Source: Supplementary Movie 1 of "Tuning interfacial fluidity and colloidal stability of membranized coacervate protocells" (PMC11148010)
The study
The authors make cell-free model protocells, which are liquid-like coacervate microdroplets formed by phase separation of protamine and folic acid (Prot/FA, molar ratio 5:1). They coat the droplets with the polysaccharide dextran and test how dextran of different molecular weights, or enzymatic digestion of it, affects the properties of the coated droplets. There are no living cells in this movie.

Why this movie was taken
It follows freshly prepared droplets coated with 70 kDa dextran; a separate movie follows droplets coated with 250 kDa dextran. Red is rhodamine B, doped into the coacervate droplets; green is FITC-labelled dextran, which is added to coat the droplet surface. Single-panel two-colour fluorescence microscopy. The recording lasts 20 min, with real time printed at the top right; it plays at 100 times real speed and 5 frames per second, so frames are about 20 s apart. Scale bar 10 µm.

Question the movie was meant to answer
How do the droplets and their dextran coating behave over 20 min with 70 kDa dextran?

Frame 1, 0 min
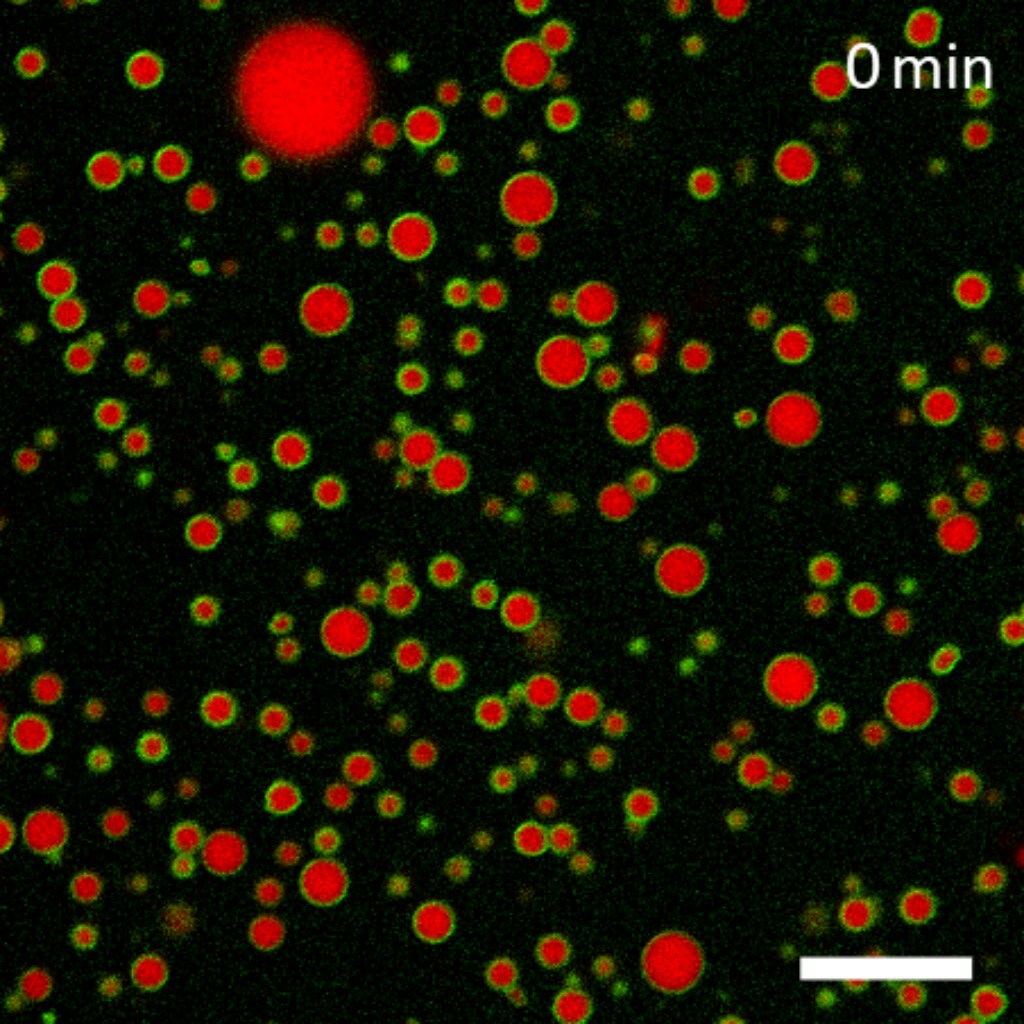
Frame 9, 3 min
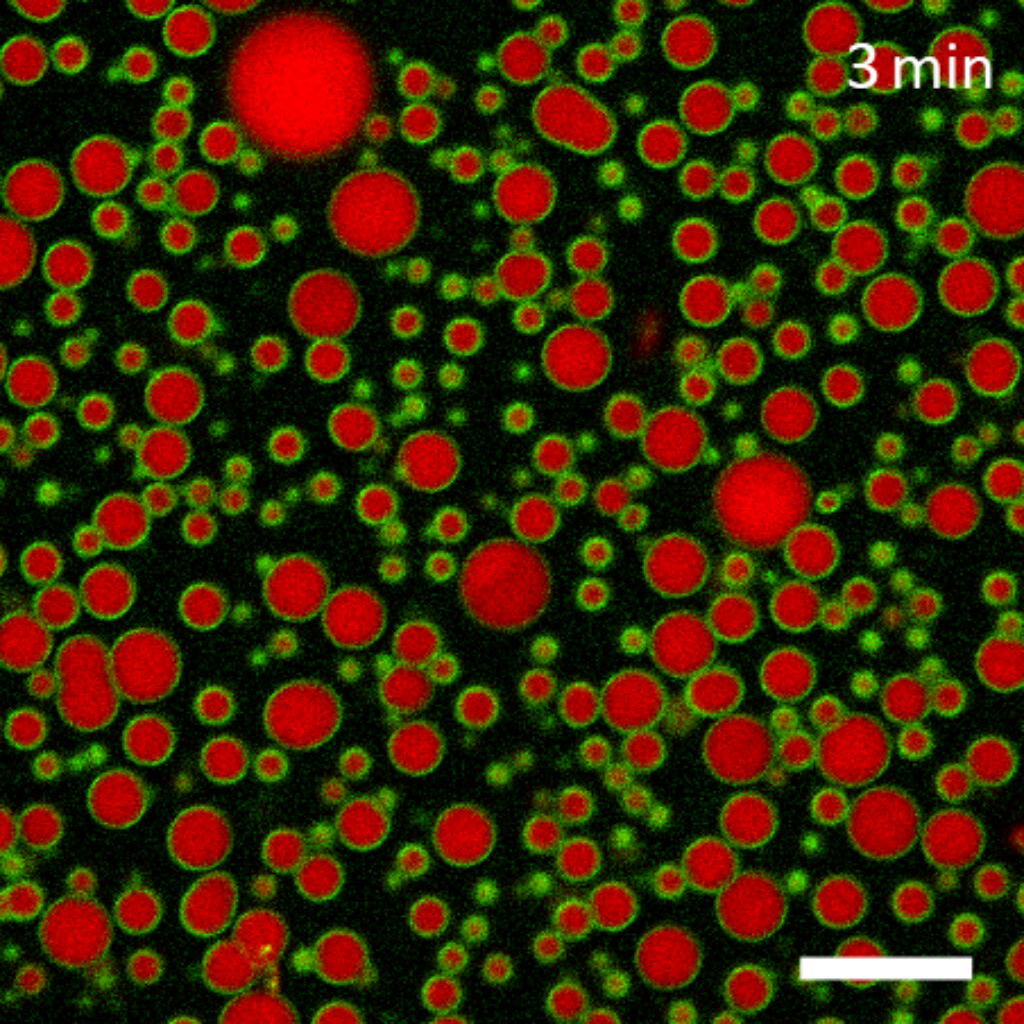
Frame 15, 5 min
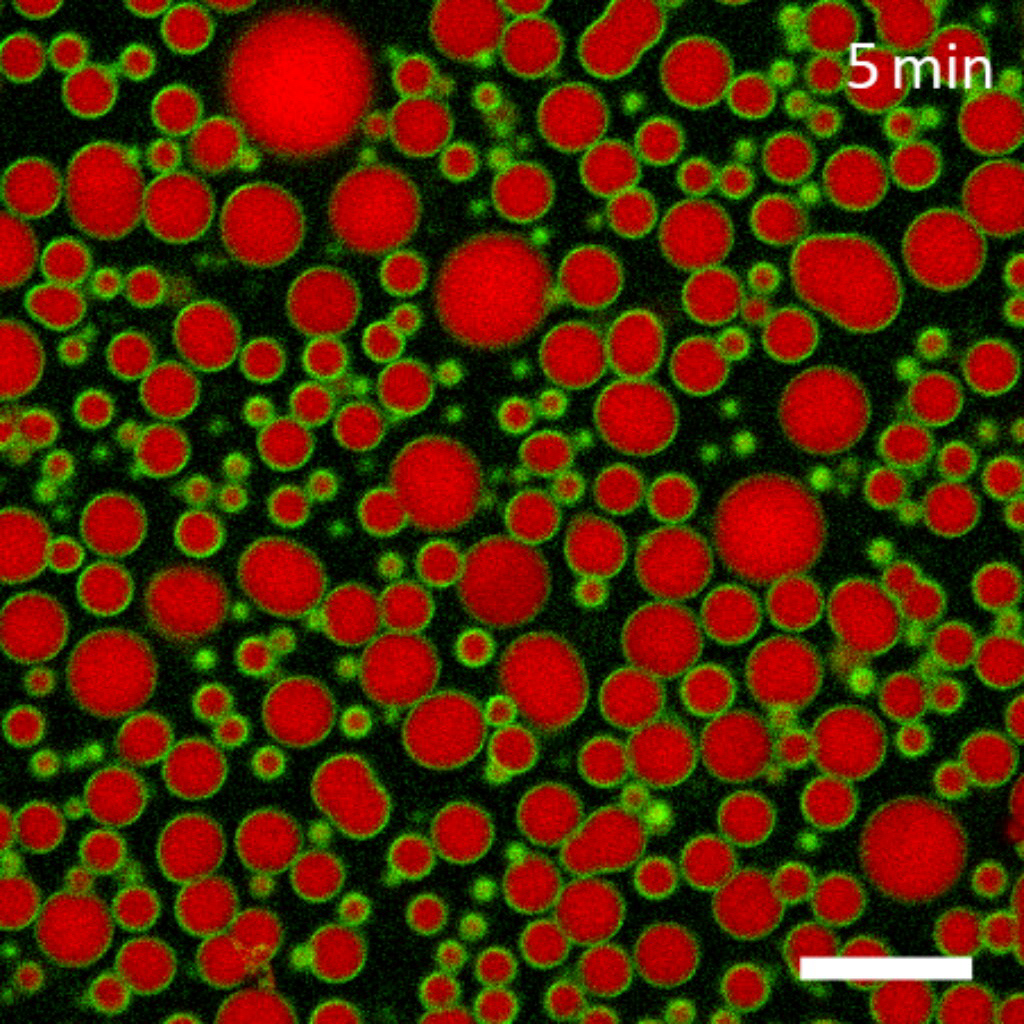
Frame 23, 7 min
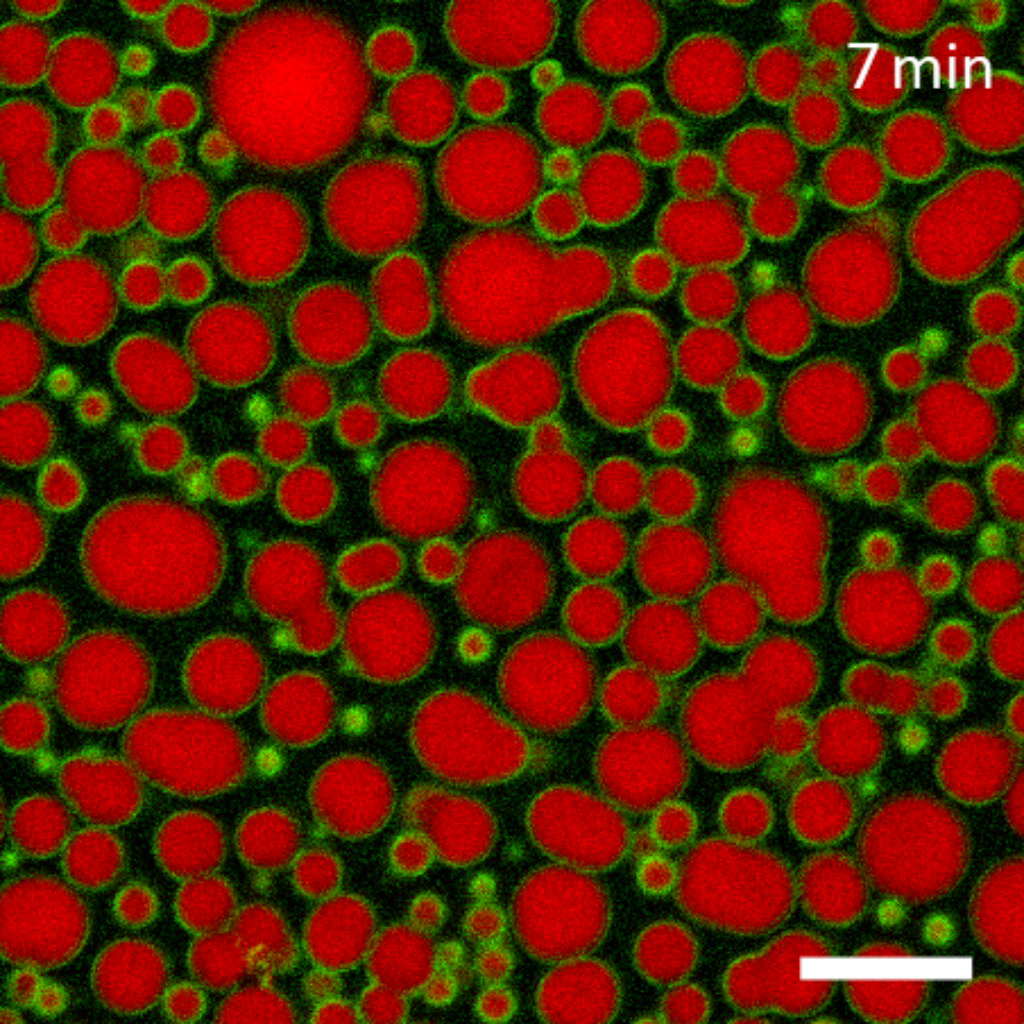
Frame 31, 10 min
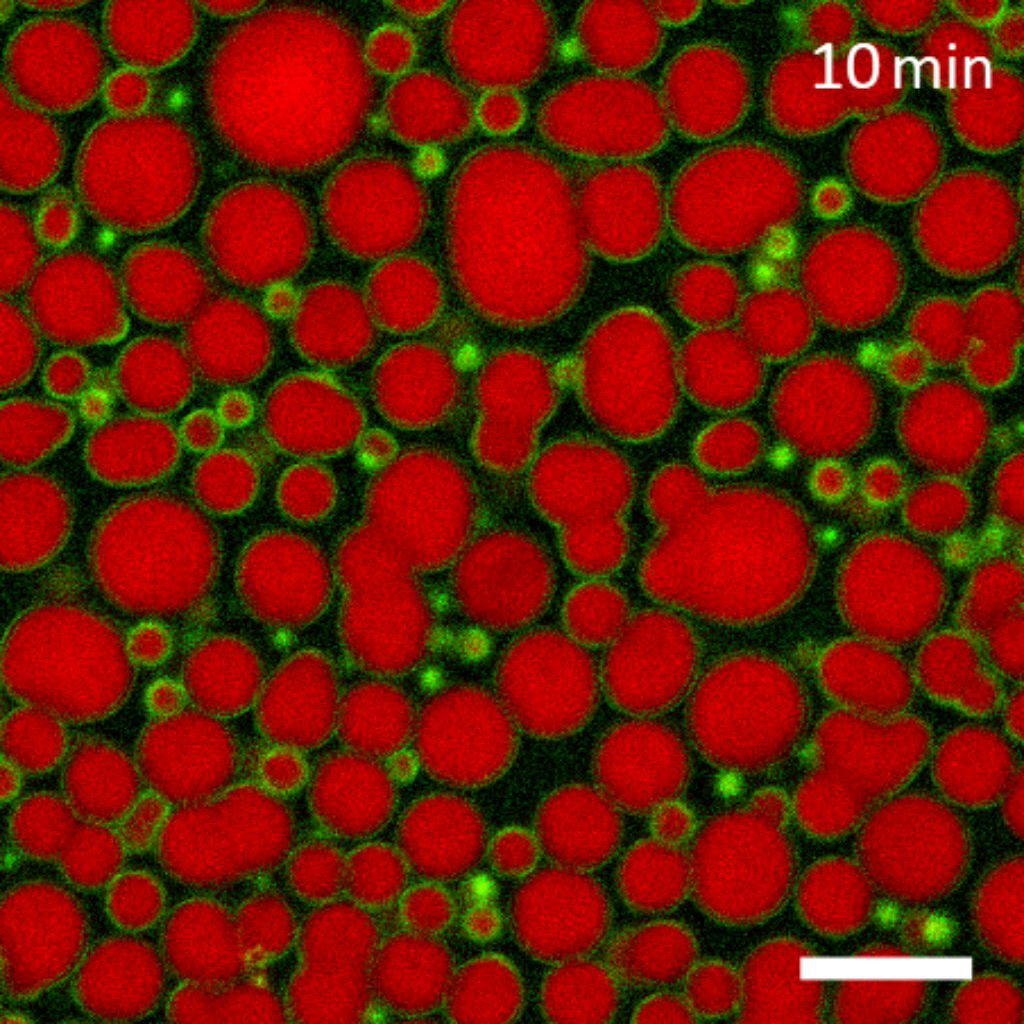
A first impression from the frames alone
Small coated droplets hardly move between frames, so they are probably stuck to the chamber floor. Seen: many isolated 1–3 µm droplets keep the same position over successive 20 s frames. One bright-rimmed droplet with free space around it stays within a fraction of a micrometre for about 6 min. Established: a free sphere of this size in water should diffuse by micrometres in 20 s, less close to a wall. Inference: the droplets adhere soon after landing, possibly through dextran or protamine bound to the glass. If so, contacts come from landing, growth and shape change, not Brownian collision. The measured wait and slow rounding would then include wall adhesion as well as the coat. The notes mention floor spreading late but not near-immobility from the start.

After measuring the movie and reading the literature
Short-dextran droplets stick; long-dextran droplets roam
In one movie each, model protocells coated with short dextran stay fixed in place soon after settling while those coated with long dextran keep wandering, so the two movies appear to differ in sticking to the floor as well as in droplet fusion.

Adhesion itself cannot be tested with these files: there is no side view, no passivated or suspended control, and one recording per coat. What can be measured is motion, and there the first reader was right.

Droplets a few micrometres wide should wander by micrometres in 20 s, even near a floor. In the 70 kDa movie, 1511 of 2086 droplet-steps end with a same-sized droplet within 0.25 µm; for isolated droplets it is 421 of 587. Chance gives under 1%. A small set of 33 isolated tracks jitters by 0.03-0.04 µm, against an expected 2-4 µm. The named droplet stays within 0.57 µm of its start in frames 11-28.

The 250 kDa movie is the comparison. By the same code only 127 of 2031 droplet-steps are still, and 23 of 497 for isolated droplets. Droplets of 3-4 µm move about 2 µm per frame, near free near-wall diffusion. Near neighbours move together a little, but distant ones do not, so field-wide flow is not the cause. The contrast removes tracking error and makes a viscous medium unlikely. Attachment of 70 kDa droplets to the floor is the simplest reading.

Some results limit it. Of 251 new arrivals, 111 are not still one frame later, so arrest need not be instant. About half of the smallest droplets are unmatched. A few 250 kDa droplets are still, without a clear difference in coat. A different slide could explain the contrast, since no floor treatment is stated.

The third movie looked helpful, as 250 kDa droplets stop moving soon after dextranase. But stopping takes 30-40 s, while the paper's curves show little coat thinning in the first minutes. Fading pipette flow is the better explanation.

The paper credits the 70 versus 250 kDa difference to coat fluidity and thickness. If one population is pinned and the other roams, their chances of meeting differ too. Size jumps were about as common in apparently isolated droplets (32 of 494) as in near-touching ones (80 of 1421), in line with growth by landing, though the count is rough. The roaming droplets should meet often yet stay apart, which would support the stability claim. Whether wall friction slows rounding was not measured.

The paper does not mention motion or attachment, and its stills cannot show it. Condensates pinned by slides are known (PMC10586374). New here is the contrast between two coats, in one movie each.

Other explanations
1. Tracking or frame artefact: <2%. Chance matches <1%; frames differ; the same code finds motion in Movie 2.

2. Viscous or gelled outer medium: about 5%. Same dextran mass in Movie 2, where droplets move; droplets keep arriving in Movie 1. Medium viscosity was not measured.

3. Droplets caging or tethering each other: about 5%. Isolated droplets are as still as all droplets (421/587 against 1511/2086). Out-of-plane links are not excluded.

4. A different slide, chamber or glass treatment between movies, as the cause of the contrast: about 40%. Only 'a glass slide' is mentioned, in the dextranase method; no passivation is described.

5. Convection or stirring as the main cause of Movie 2 motion: about 10%. Pairs closer than 6 µm share some motion (correlation 0.23, 95% 0.00-0.45, 58 pairs), falling to 0.05 (-0.02 to 0.12) at 6-12 µm and 0.01 (-0.04 to 0.06) at 12-25 µm. So no field-wide flow, but local co-motion (contact, hydrodynamics or stirring) is possible. Either way the droplets are not stuck.

6. Movie 3 arrest due to fading pipette flow rather than enzyme: about 70%. The paper's own Fig. 3c and Supplementary Fig. 6 show little coat thinning in the first minutes at this dose, whereas motion stops by 30-40 s. This counts against coat loss as the cause.

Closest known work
Nearest, opened by passages: PMC10586374. Macromolecular condensates wet and spread on common slides; BSA droplets lowered onto PEG-silane glass wetted it at once and became immobilised, while fusion went freely on a repellent PEGDA hydrogel; complex coacervates also partly wet PEG-silane. Same: condensate droplets pinned by a substrate, complicating imaging. Differs: there the substrate is varied; here the droplet's dextran coat differs (70 against 250 kDa). Left as new: a measured mobility contrast between two coats, one movie each.

PMC11148010 (source, opened): same droplets; fusion and size, not mobility.

Openings of abstracts only: PMC12232295 (protein tunes wetting between coacervate phases), PMC12412170 (nanomotor-driven membrane-coated coacervates), PMC9910039 (review of membranized coacervates).

Ten searches (last) found no report of coat molecular weight changing coacervate adhesion to glass; titles and abstracts only.

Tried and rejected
Blob detection on every frame gave no output and was replaced by thresholding plus watershed; this fails in crowded fields after about 5 min, so counts use frames 1-9. Coat or core intensity did not separate still from mobile Movie 2 droplets (non-red signal 69 vs 76, red 100 vs 94), though one dim-red droplet visibly stays put. Movie 3 as evidence that coat removal switches sticking on: withdrawn, because the published thickness curves barely move in the first minutes. Scan distortion in Movie 2 (minor/major axis 0.89, n=21, against 0.97, n=186) fits motion during scanning, but few droplets qualified and settings may differ, so it is not relied on. Diffusion coefficients for small Movie 2 droplets could not be fitted. Movie 4 is jammed.

